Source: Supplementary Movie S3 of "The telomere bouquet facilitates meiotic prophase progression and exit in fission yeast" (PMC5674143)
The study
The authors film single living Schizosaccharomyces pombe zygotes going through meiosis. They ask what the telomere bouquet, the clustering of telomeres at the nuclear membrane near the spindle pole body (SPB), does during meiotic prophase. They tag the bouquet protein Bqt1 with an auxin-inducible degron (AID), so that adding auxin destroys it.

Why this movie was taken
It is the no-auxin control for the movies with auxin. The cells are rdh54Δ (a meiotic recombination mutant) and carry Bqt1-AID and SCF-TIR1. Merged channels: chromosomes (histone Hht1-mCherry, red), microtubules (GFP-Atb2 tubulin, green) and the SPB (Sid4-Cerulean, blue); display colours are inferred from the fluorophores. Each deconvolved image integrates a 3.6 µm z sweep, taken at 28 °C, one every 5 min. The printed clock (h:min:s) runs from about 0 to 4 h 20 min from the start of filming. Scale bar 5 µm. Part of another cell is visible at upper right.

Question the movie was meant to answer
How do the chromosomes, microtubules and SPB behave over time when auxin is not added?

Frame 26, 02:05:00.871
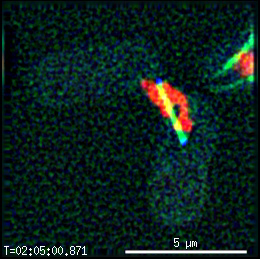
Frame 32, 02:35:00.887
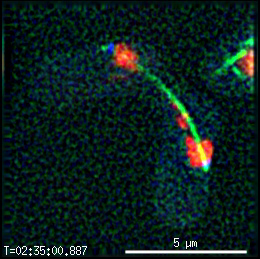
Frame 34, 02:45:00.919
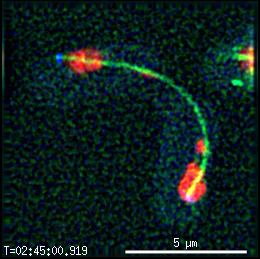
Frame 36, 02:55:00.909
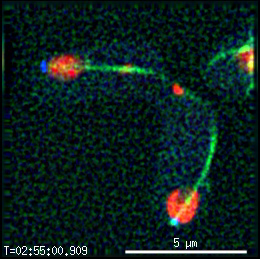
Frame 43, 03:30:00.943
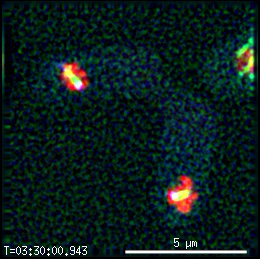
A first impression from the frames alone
Late laggards all head for the same pole, and the second crosses the bend while the spindle has almost stopped elongating. Seen: at 160 min three chromatin pieces trail the lower mass. By 165 min one is in the upper arm. A second stays near the lower mass, then moves away from it and is isolated at the bend at 175 min. It covered about 2.1 µm in that last step, while the whole spindle grew by only about 0.8 µm, so elongation alone cannot easily carry it. Notes 15 to 17 describe this movement but not that it is sequential and biased: every piece clearly seen crossing goes to the upper pole. Inference: kinetochores attached to the upper pole may be completing late, staggered poleward movement, as if homologues or entangled chromatids let go one at a time. A one-sided attachment or linkage fault in rdh54Δ is possible. Identity and correctness of segregation are unknown.

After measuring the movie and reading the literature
Late chromosome pieces cross towards one pole
In one recombination-defective fission yeast cell, two chromosome pieces left behind in the first meiotic division crossed to the far side one after the other, the first mostly carried along as the spindle lengthened and the second moving nearly 2 µm closer to the far pole in a single 5-minute step, although where the second one ended was not seen.

What is missing comes first. This is one cell and one anaphase, without a centromere marker, without an rdh54+ control, filmed every 5 min. No test of the cause could be run.

When a fission yeast zygote divides in meiosis I, homologous chromosomes part and the spindle then lengthens. In this rdh54Δ cell the separation is untidy. By 160 min (frame 33) two free pieces and a bud trail the lower mass along a spindle that curves through the cell bend.

Tracking along the spindle splits the reader's story in two. The first piece stays 3.5-4.7 µm from the upper pole while its distance from the lower pole grows from 3.7 to 8.8 µm. It crosses the bend mainly by travelling with the upper half-spindle. The second first stays with the lower half. From 170 to 175 min the spindle lengthens by 1.0 µm, yet this piece comes 1.7 µm closer to the upper pole (1.3 µm by straight line). Uniform elongation cannot do this. So one of two pieces, in one step, made a move of its own.

The common destination is weaker. At 180 min no fragment is left between the masses, by a test that finds the pieces in the three preceding frames. The tail on the upper mass is probably piece one. Piece two would have needed about 4 µm to join it. The upper mass shows no gain in red; the lower rises slightly, but red is saturated, so neither end is shown. The third piece rejoined the lower mass or fused with piece two. Two pieces going the same way is no evidence of bias.

The mechanism is open. Late release of linked chromosomes fits the strain's persistent Rec12-dependent repair foci. Faulty sister attachment is a fair alternative, known in meiosis I without chiasmata. Local sliding is not excluded, since piece two sits in a dim gap between bright spindle arms.

The source paper covers the general phenomenon: rdh54Δ segregation is defective and bridges occur in 22.3% against 4.7% in wild type. It does not show this sequence. Fig. 8a, the same cell, jumps from 150 to 180 min and is captioned normal meiosis; the movie list specifies normal bipolar spindle formation. No other supplied movie offers a comparable anaphase.

Verdict: real laggards and one real late step, an instance of a known kind. Fast imaging with tagged centromeres in rdh54Δ and rdh54Δ rec12Δ would decide.

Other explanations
1. Merotelic or bi-oriented sister kinetochores, pieces being chromatids pulled from both poles, about 30%. For: bi-oriented sisters impair anaphase A in fission yeast meiosis I without chiasmata; compact separate pieces. Against: no marker; rdh54Δ recombination defects are called modest. It can coexist with the main explanation.
2. Passive carriage in the nuclear bridge or local sliding with spindle fragments, about 20%. For: piece 1 stays 3.5-4.7 µm from the upper pole; piece 2 lies in a dim gap between two bright spindle arms in frame 36. Against: piece 2 approaches the upper pole while the whole spindle lengthens.
3. Frame 35 and 36 pieces differ, or depth effects in a curved spindle, about 5%. For: a single projection of a 3.6 µm sweep. Against: two fragments with a steady brightness order.

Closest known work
Nearest: PMC5674143, the source (opened, passages and figures): same cell and rdh54Δ background, reports defective segregation and bridge frequency. Left as new: only the order and one late step of laggards in one cell. PMC8061696 (opened, passages): fission yeast meiosis I; homologous centromeres separate by anaphase A then B; anaphase A impaired in rec12Δ through bi-oriented sisters. Same division; differs in genotype and in using tagged centromeres. PMC1931489 (opened, passages): laggards with merotelic features in pcs1/mde4 mutants in mitosis and meiosis II, little effect in meiosis I. PMC6509349 (opened, passages): meiosis I bridges at rDNA in hta2Δ with nuclei reuniting; here they do not reunite. PMC6823302 (opened by keyword): no matching passage found.

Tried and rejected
A check lengths (scale half true size). Red sums to decide piece 2's destination: saturated, no gain at the upper mass, slight rise at the lower. Final red totals per nucleus as a test of missegregation: upper-left signal fluctuates (51-76 thousand, frames 45-50). One-sided bias: two pieces in one cell, two of two in the same direction happens half the time by chance. Other movies as controls: no comparable spindle.

